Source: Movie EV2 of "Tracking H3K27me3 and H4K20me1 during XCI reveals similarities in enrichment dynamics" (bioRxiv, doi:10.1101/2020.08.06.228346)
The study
The authors film X chromosome inactivation in living female mouse embryonic stem cells, using genetically encoded probes for histone marks (mintbodies: antibody fragments fused to a fluorescent protein) together with a probe for Xist, the long non-coding RNA that triggers inactivation.

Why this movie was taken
It follows Xist RNA and the histone mark H3K27me3 in the same cells. In this TX1072-derived line, doxycycline switches on Xist from one X chromosome, and that Xist carries 18 Bgl stem loops bound by BglG-mCherry with a nuclear localisation signal. The cells also express an H3K27me3 mintbody fused to sfGFP. Colours are swapped for display: left, merge; middle, BglG (Xist), green in the merge; right, mintbody (H3K27me3), red in the merge. Maximum-intensity projections of a spinning-disk stack, every 15 min; printed clock 0.00 to 6.00 hrs. The legend says imaging began about 1 h after doxycycline; the text says 5 min. Scale bar 10 µm.

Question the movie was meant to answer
After doxycycline, where and when do the Xist RNA and H3K27me3 mintbody signals change in individual nuclei, and how do they relate in space and time?

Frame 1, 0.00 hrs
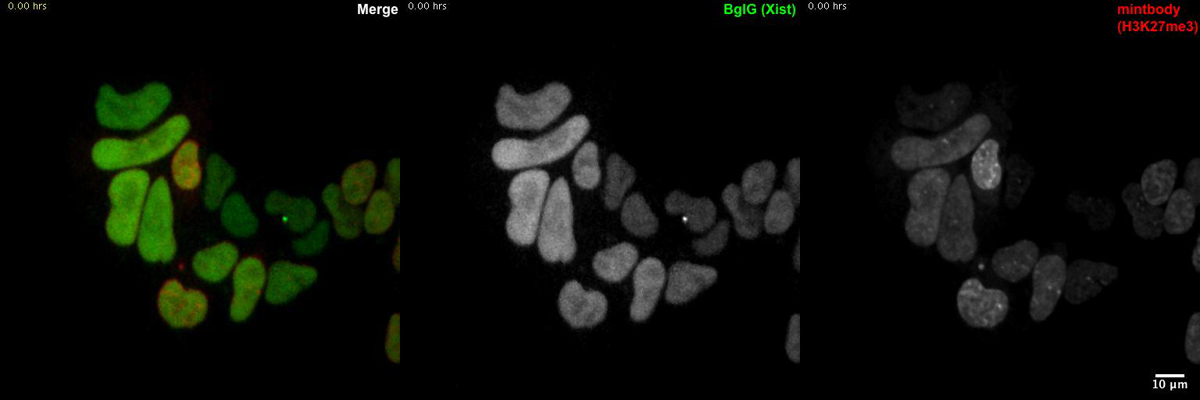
These are female mouse embryonic stem cells, in which both X chromosomes are normally still active. Doxycycline forces Xist transcription from one X. The RNA then spreads in cis over that chromosome, and in TX1072 cells it is known to bring PRC1-dependent H2AK119 ubiquitination first and PRC2-dependent H3K27me3 soon after (PMC6333919). BglG-mCherry carries a nuclear localisation signal, so it fills the nucleus until Bgl-tagged Xist concentrates it. The mintbody binds H3K27me3 reversibly, so local enrichment reports where the mark is dense. The movie tests whether, and how long after, the mark builds up where Xist accumulates.

At this point nearly every nucleus holds only unbound BglG, spread evenly through the nucleoplasm, so no cell has a convincing Xist accumulation. One very sharp, intense BglG point lies at the margin of a dim nucleus in the middle of the group, with no mintbody focus. An early Xist site is possible, but its intensity and edge position fit a probe aggregate at least as well. Elsewhere the mintbody is diffuse with small speckles, probably pre-existing H3K27me3-rich chromatin, and no nucleus shows a chromosome-sized domain. Overall brightness differs widely between cells in both probes, most likely reflecting expression level, so local enrichment within each nucleus is the meaningful readout. Because the reported delay after doxycycline is either 5 min or about 1 h, clock zero is not induction time.

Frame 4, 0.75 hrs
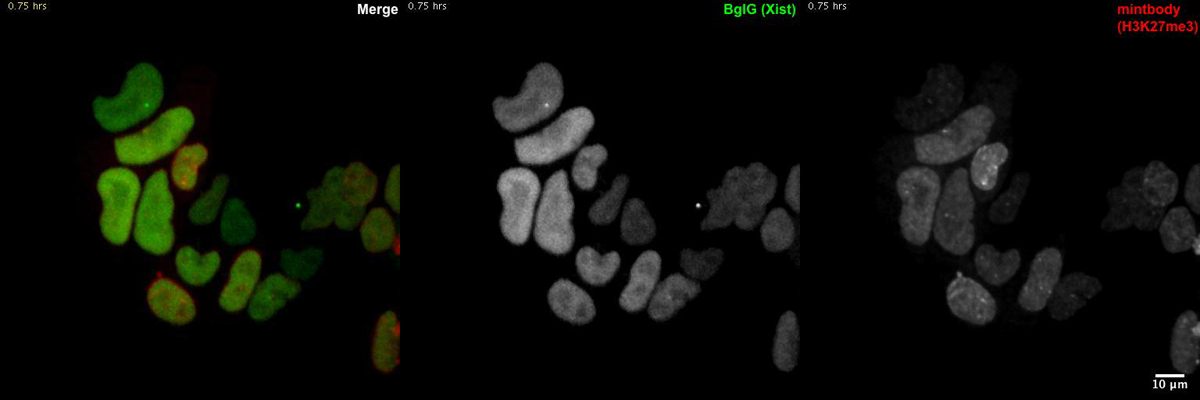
Xist RNA is probably beginning to accumulate in the uppermost cell. A small BglG focus is faintly visible in its nucleus at 0.50 hrs, then brighter in a similar place at 0.75 hrs. That persistence fits Bgl-tagged transcripts gathering near their gene faster than they leave, before they coat much of the X. A weaker spot in the small mintbody-rich nucleus below it is seen at 0.50 hrs and not at 0.75 hrs, so I would not count it yet. Most other nuclei still hold evenly spread, unbound BglG, as expected if cells respond to doxycycline at different times.

H3K27me3 shows no matching domain: at the uppermost cell's focus the mintbody is no brighter than in the surrounding nucleus, and elsewhere it keeps its diffuse signal and small speckles. Either PRC2 has not yet enriched the mark around Xist, or the local gain is still below detection.

The sharp BglG point seen at the start lies clear of any nucleus at 0.25 and 0.75 hrs and only touches a nuclear edge at 0.50 hrs, so it is probably an extranuclear probe aggregate or debris, not a Xist site.

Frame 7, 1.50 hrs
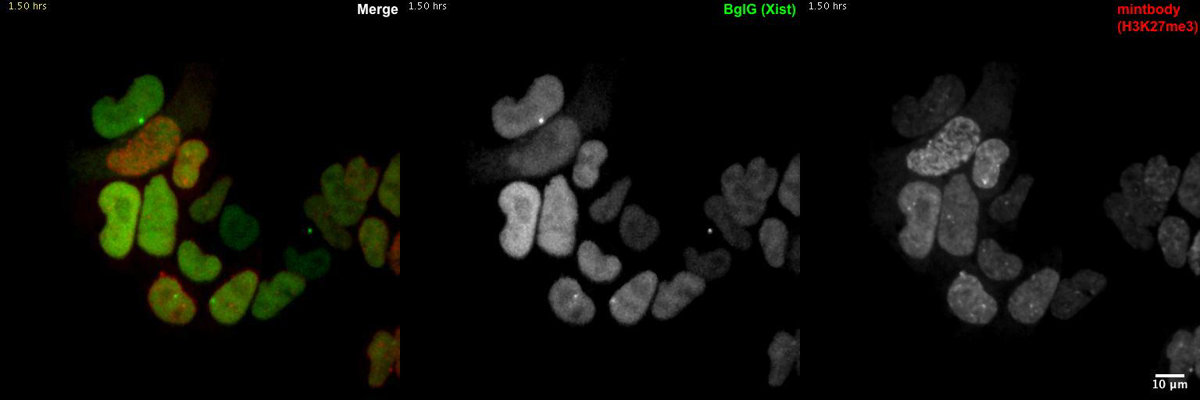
Xist is now probably accumulating in more than one cell, and these cells are not in step. The uppermost nucleus's BglG focus dims at 1.00 hrs, then is clearly brighter by 1.50 hrs. Bursty transcription could explain this, though focus shifts could too. The elongated nucleus at the bottom of the group has held a focus at its edge since 1.00 hrs, and its neighbour to the left first shows a distinct one at 1.50 hrs, not yet proven to last. All remain compact, so Xist has probably not spread far along the X. No mintbody domain has clearly formed at these sites.

The large cell below the uppermost one is entering mitosis. Its mintbody pattern coarsens by 1.25 hrs and covers the whole nucleus in dense patches by 1.50 hrs, as marked chromatin condenses. BglG simultaneously leaks into the cytoplasm, implying that the nuclear envelope has become permeable. This genome-wide change reflects chromosome condensation, not Xist-driven H3K27me3 gain.

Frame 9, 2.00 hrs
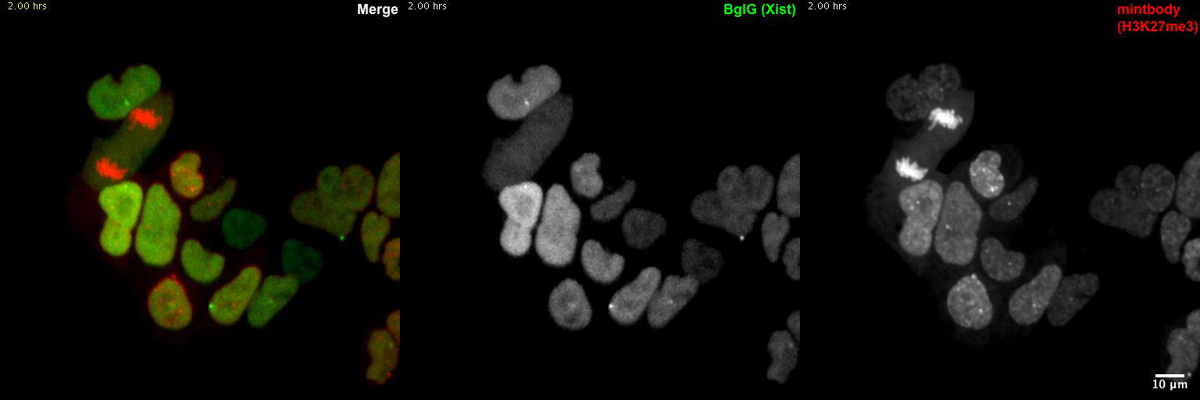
The large cell has gone from chromosome condensation through chromosome congression to anaphase in about half an hour. At 1.75 hrs its mintbody-bound chromosomes form one compact, irregular mass, and by 2.00 hrs two separate sets lie toward opposite ends of the elongated cell. The mintbody stays concentrated on the chromosomes throughout, so H3K27me3 remains accessible in mitosis and can pass to both daughters. BglG fills the whole cell with no chromosomal focus, as expected for free probe after envelope breakdown; Xist accumulation is not detectable here.

In interphase nuclei, Xist foci remain compact and unsteady. The uppermost nucleus keeps a dimmer one; the elongated bottom nucleus's edge focus nearly vanishes at 1.75 hrs, then returns brightly. Its left neighbour's focus fades, so it is not yet a stable accumulation site. Transcriptional bursts or focal drift could explain this. Faint new spots in two other nuclei need confirmation. None of these sites has a clear matching mintbody domain.

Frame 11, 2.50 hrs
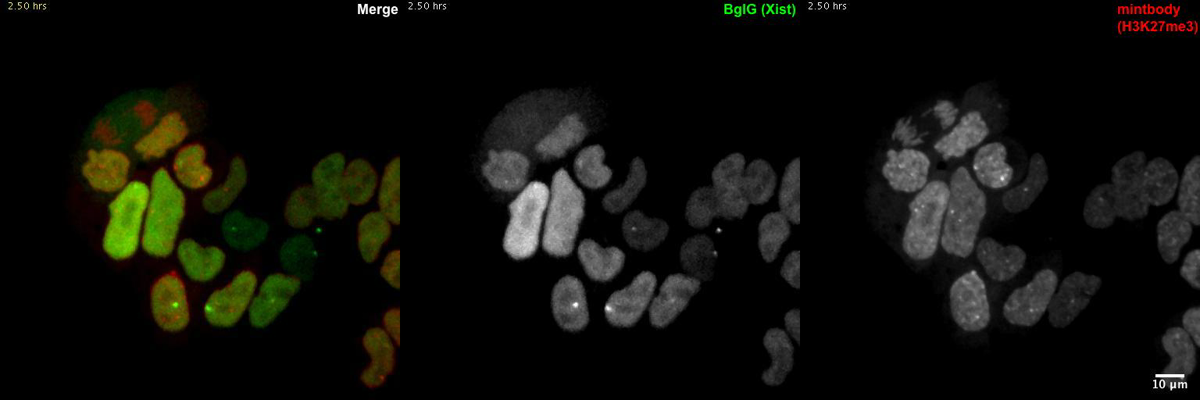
Xist accumulation is strengthening in some interphase cells while division interrupts it in another. The round bottom nucleus's BglG focus brightens at 2.25 hrs and again by 2.50 hrs, so it now looks like a sustained accumulation site. Its elongated neighbour keeps its edge focus, and the next nucleus along holds a faint spot at every time point since 2.00 hrs. A weakly BglG-expressing nucleus, and a second dim one beside it, show new spots at 2.50 hrs.

H3K27me3 may be starting to follow. The mintbody is about 1.2 to 1.3 times its surroundings at the round nucleus's focus, where it was level at 1.75 and 2.00 hrs, and is beginning to rise at the elongated nucleus's edge. Both gains are still within the range of ordinary speckles. The third nucleus's spot lies on or beside a speckle like one seen there since the start, so that overlap need not be new mark.

The uppermost cell loses its nuclear BglG compartment and is already entering anaphase at 2.25 hrs, with two facing mintbody-marked chromosome sets that are farther apart by 2.50 hrs. A faint BglG spot near the chromosomes is then lost, which fits the release of Xist at anaphase known from mouse pre-B cells (PMC12431858), though focal drift could also hide it. The earlier dividing cell's daughters decondense their chromosomes and re-import BglG by 2.50 hrs, implying resealed envelopes.

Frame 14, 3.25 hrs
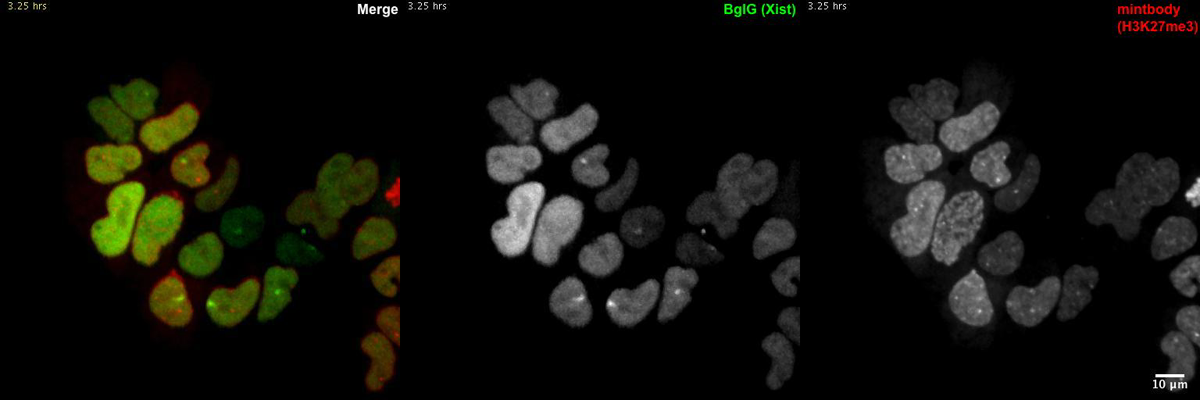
Xist is now accumulating in more cells, and in one it has begun to occupy a larger territory. In the round bottom nucleus the compact BglG focus stretches into an irregular patch, from about 1.8 µm long at 2.50 hrs to about 3.2 µm by 3.00 hrs, then looks dimmer at 3.25 hrs. This probably reflects RNA moving from its gene onto nearby X chromatin, though locus motion could contribute. Its elongated neighbour keeps a compact edge focus and the next nucleus along keeps its spot. The small mintbody-rich nucleus has a clear focus from 3.00 hrs, and the weakly expressing nucleus's spot persists and widens.

H3K27me3 now looks locally raised at the elongated nucleus's focus: the mintbody there is about 1.4 times its surroundings at 3.00 and 3.25 hrs, whereas before 2.25 hrs it was no brighter than its surroundings. This is the best case so far for mark gained after Xist. The round nucleus's rise stays slight, at about 1.3 times. The small nucleus shows no gain at 3.00 hrs, when its focus is already clear, and a first hint at 3.25 hrs; its brightest speckle lies elsewhere.

The uppermost cell's daughters re-import BglG by 3.00 hrs; one shows a faint, unconfirmed spot at 3.25 hrs. One of the large paired nuclei enters prophase: marked chromatin condenses into strands while BglG stays nuclear, so its envelope is still intact.

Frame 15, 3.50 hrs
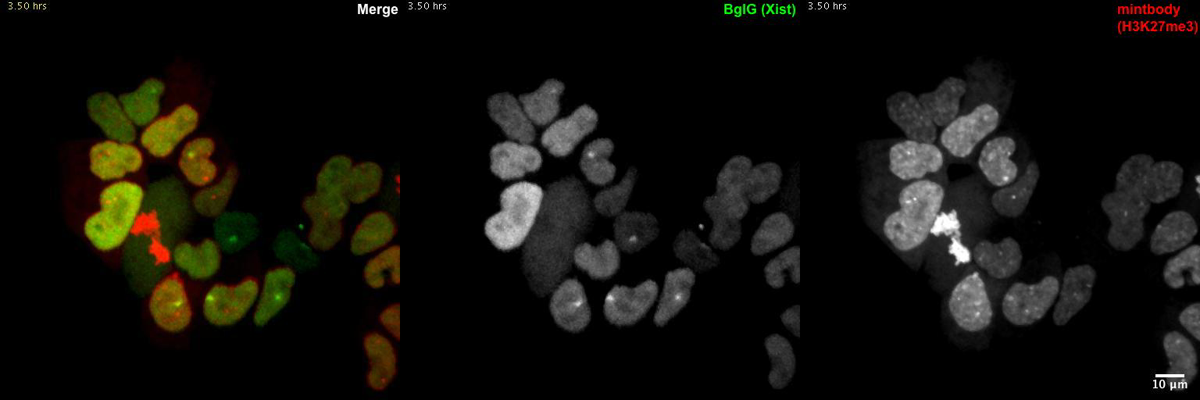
The large cell seen in prophase has broken down its nuclear envelope and entered mitosis proper within 15 min. BglG, which relies on import to stay nuclear, has diluted to a faint, even level through the enlarged cell outline. The mintbody-marked strands have collapsed into a very bright, lobed mass. This is most likely prometaphase chromosomes congressing, although the two lobes leave early anaphase possible. As in the earlier divisions, the brightness reflects existing H3K27me3 being packed tightly. The cell had no clear Xist focus beforehand, so it says nothing about Xist release.

Xist accumulation persists in the interphase cells. The small mintbody-rich nucleus, the elongated bottom nucleus and its right-hand neighbour keep their foci, the weakly expressing nucleus's spot is clearly brighter, and the round bottom nucleus's patch holds roughly its 3 µm length.

H3K27me3 is now locally raised at several of these sites. In the small mintbody-rich nucleus a broad mintbody patch lies on the Xist focus, only about half an hour after that focus became clear, and the elongated nucleus's edge enrichment persists. The uppermost cell's daughter has a faint Xist spot with a small mintbody speckle at the same place. Since speckles are common, persistence will matter more than any single overlap.

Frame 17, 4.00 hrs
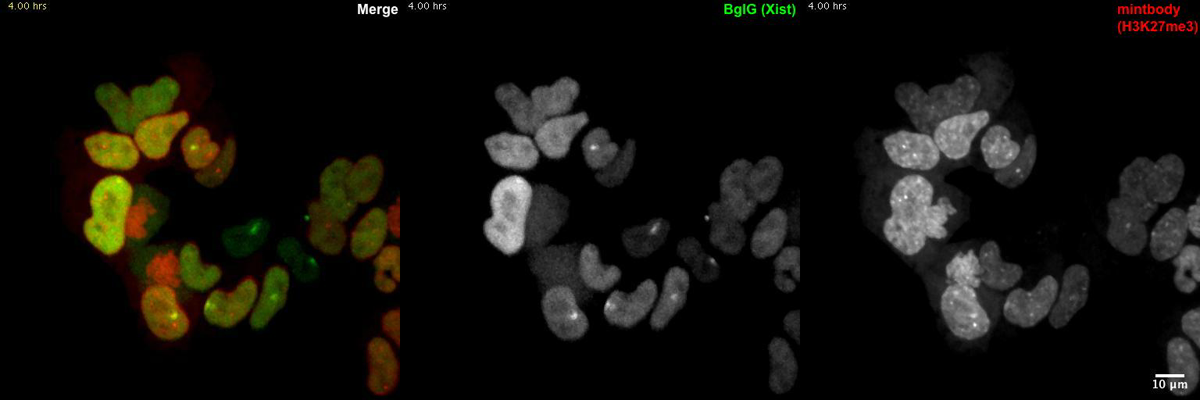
The large mitotic cell has completed anaphase and is dividing into two. Its mintbody-marked chromosomes form two facing sets with trailing arms at 3.75 hrs, so the bright mass at 3.50 hrs was more likely a congressing or metaphase plate. By 4.00 hrs the sets are well separated, broader and dimmer, as expected when decondensing chromatin dilutes the mark locally. BglG remains cytoplasmic in both daughters, so nuclear import has not yet recovered.

The clearest Xist gain is in the weakly BglG-expressing nucleus: its spot brightens to about five times the nuclear level at 3.75 hrs and is an elongated patch about 3 µm long by 4.00 hrs, probably Xist spreading along the X. The second dim nucleus's edge spot, present since 2.50 hrs, also strengthens. Both have almost no mintbody signal, so they cannot report H3K27me3; they do show that bright BglG does not leak into the mintbody channel.

Elsewhere the mark is keeping company with Xist. The mintbody patch stays on the focus of the small mintbody-rich nucleus through all three time points since 3.50 hrs, and enrichment persists at the elongated nucleus's focus and its right-hand neighbour's. In the round bottom nucleus the mintbody is now about 1.4 times its surroundings over the Xist patch itself, although a separate bright speckle sits close beside it.

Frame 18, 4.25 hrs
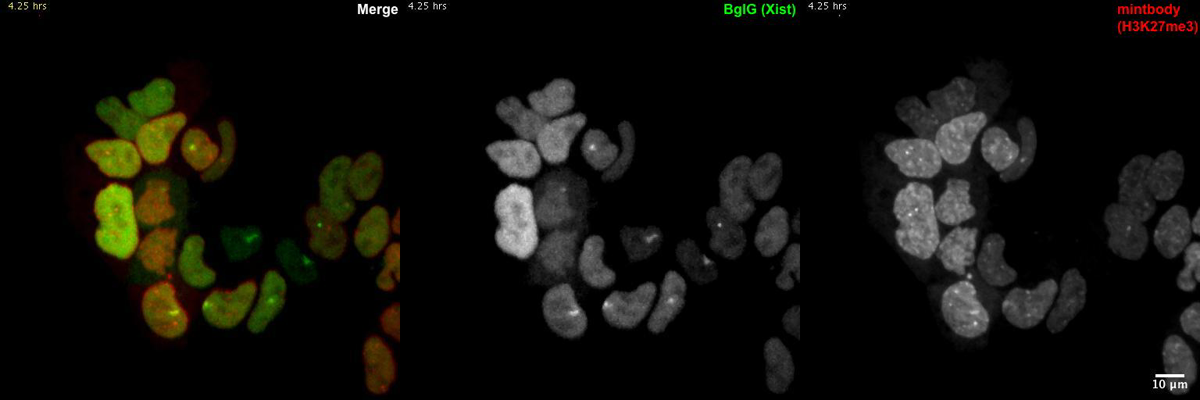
The two daughters of the latest division are rebuilding interphase nuclei. Their mintbody-marked chromatin has loosened from ragged anaphase masses into broader, dimmer, granular nuclei. BglG is now slightly stronger over this chromatin than in the surrounding cytoplasm, so import is probably restarting through a resealing envelope. The small mintbody-positive dot beside the lower daughter is not a product of this division: it has stayed next to the round bottom nucleus since the start, so it is more likely a probe aggregate or an older micronucleus.

Xist territories persist and look larger in several interphase cells. The weakly BglG-expressing nucleus's patch reaches its greatest extent so far, its dim neighbour holds a distinct one, and the round bottom nucleus's patch is again drawn out to about 3.6 µm. In that nucleus a bright mintbody streak of similar shape now lies over the Xist patch, so H3K27me3 gain there is convincing, about two hours after its focus became sustained. The small mintbody-rich nucleus also keeps its mintbody patch on Xist.

A BglG spot now overlaps a nucleus in the right-hand group, but it lay outside that nucleus at 4.00 hrs and has the sharpness of the point that has wandered between cells since the start. It carries no mintbody signal, so it is probably that aggregate, overlapping in projection.

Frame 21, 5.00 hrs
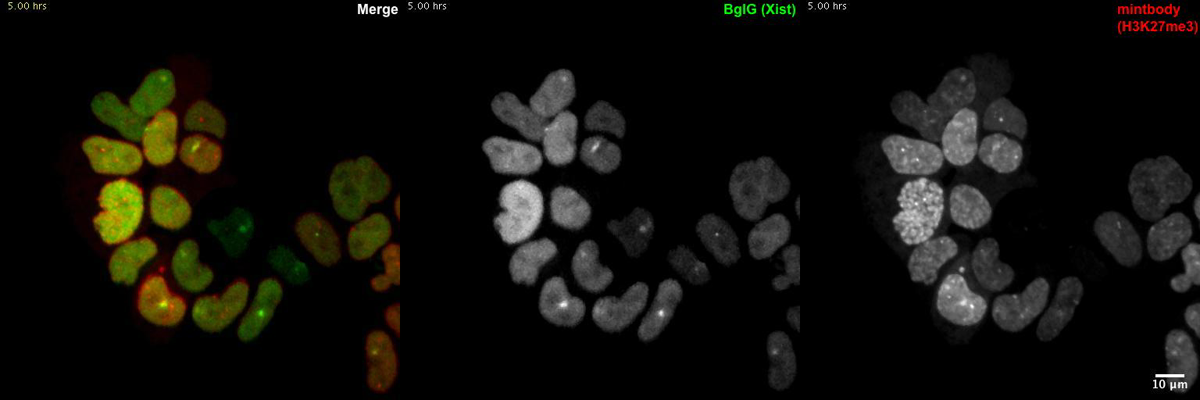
Xist is still building up in some cells and redistributing or fading in others. In the small mintbody-rich nucleus, the compact BglG focus brightens to 4.75 hrs and draws out into a streak about 3.6 µm long by 5.00 hrs, probably as RNA spreads from its gene along the X. The right-hand bottom nucleus's focus brightens yet stays compact. The weakly expressing nucleus's patch contracts, and the elongated bottom nucleus's edge focus weakens by 5.00 hrs, so territories do not simply grow. New Xist foci appear at the tip of the upper-left nucleus from 4.50 hrs, where it meets a brighter neighbour, and faintly in the kidney-shaped nucleus.

H3K27me3 is now enriched at most established Xist sites. Mintbody signal is clearly raised over the round bottom nucleus's patch, the small nucleus's streak, the right-hand bottom nucleus's focus and the elongated nucleus's edge. The topmost nucleus, a daughter of the uppermost cell, shows the strongest gain, with mintbody up to twice its surroundings at a dim Xist focus.

The spot in the right-hand group changes position within its nucleus's outline and still has no lasting mintbody partner, as expected of an overlying aggregate.

The recent daughters finish re-importing BglG, with no clear Xist focus. The large nucleus beside them enters prophase: its mintbody-marked chromatin condenses into coarse clumps while BglG remains nuclear.

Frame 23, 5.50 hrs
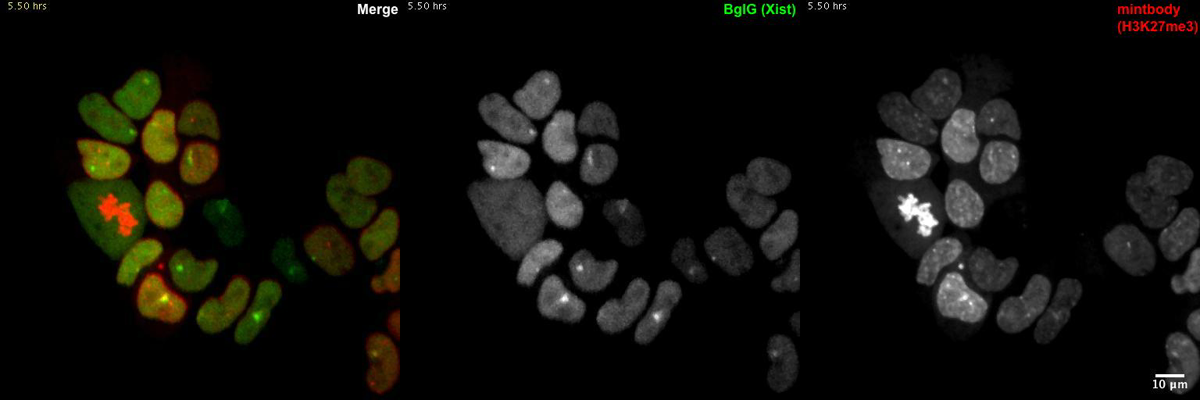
Xist accumulation is appearing in more cells. The kidney-shaped nucleus just above the bottom row, with only a faint BglG patch at 5.00 hrs, has a bright compact focus by 5.25 hrs that lasts to 5.50 hrs. The upper-left elongated nucleus's tip focus, seen since 4.50 hrs, now stands clear of its neighbour. The nucleus below it shows a focus only at 5.50 hrs, so that remains provisional. The streak in the small mintbody-rich nucleus lengthens to about 5 µm while its peak dims; its summed BglG excess is almost unchanged, so existing RNA has probably redistributed along the X, though chromosome rotation could contribute. The elongated bottom nucleus's edge focus has nearly gone by 5.50 hrs, yet mintbody stays raised there.

H3K27me3 follows most of these sites. A mintbody streak lies along the small nucleus's Xist streak, and enrichment persists in the round and right-hand bottom nuclei and the topmost one. The upper-left nucleus's tip gains a mintbody patch by 5.50 hrs, and the kidney-shaped nucleus's focus has a modest one. The new focus below the upper-left nucleus has none.

The prophase cell has lost its nuclear envelope: BglG fills the cell, while mintbody-bound chromosomes go from a horseshoe to a tighter mass, consistent with prometaphase congression.

The right-hand group's spot shifts from its nucleus's centre to opposite edges, as a mobile aggregate would.

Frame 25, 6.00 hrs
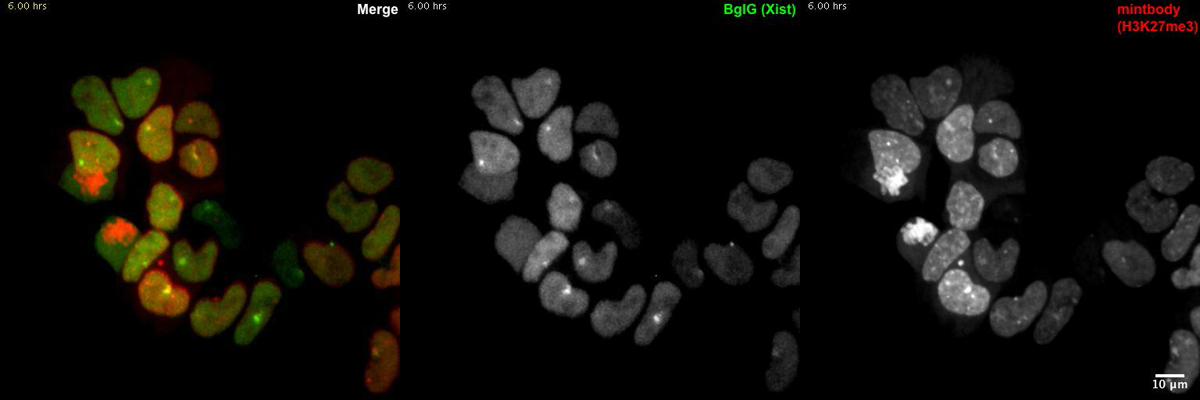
H3K27me3 remains locally enriched at Xist sites in most responding interphase cells. In the small mintbody-rich nucleus a mintbody streak coincides with the Xist streak, which is now shorter and dimmer; the upper-left nucleus's tip and the topmost nucleus each hold a mintbody patch at the Xist focus, about twice its surroundings in the topmost. The round, right-hand and kidney-shaped nuclei also keep mintbody over Xist. This persistence probably reflects Polycomb activity on Xist-coated chromatin. The daughter of the first division just right of the upper-left nucleus also has a brighter Xist focus by 6.00 hrs.

The nucleus below the upper-left one keeps its focus, confirming accumulation, but half an hour after onset the mintbody at the focus is still level with its surroundings. With the weakly mintbody-expressing nuclei, this argues against channel bleed-through and fits H3K27me3 gain lagging Xist by cell-specific intervals. The elongated bottom nucleus shows the opposite state: mintbody stays raised where its Xist focus has faded.

The mitotic cell aligns its chromosomes by 5.75 hrs, and by 6.00 hrs its two sets occupy separate daughters. BglG remains cytoplasmic, with no Xist focus. The right-hand spot reaches its nucleus's outer edge, again favouring an aggregate.

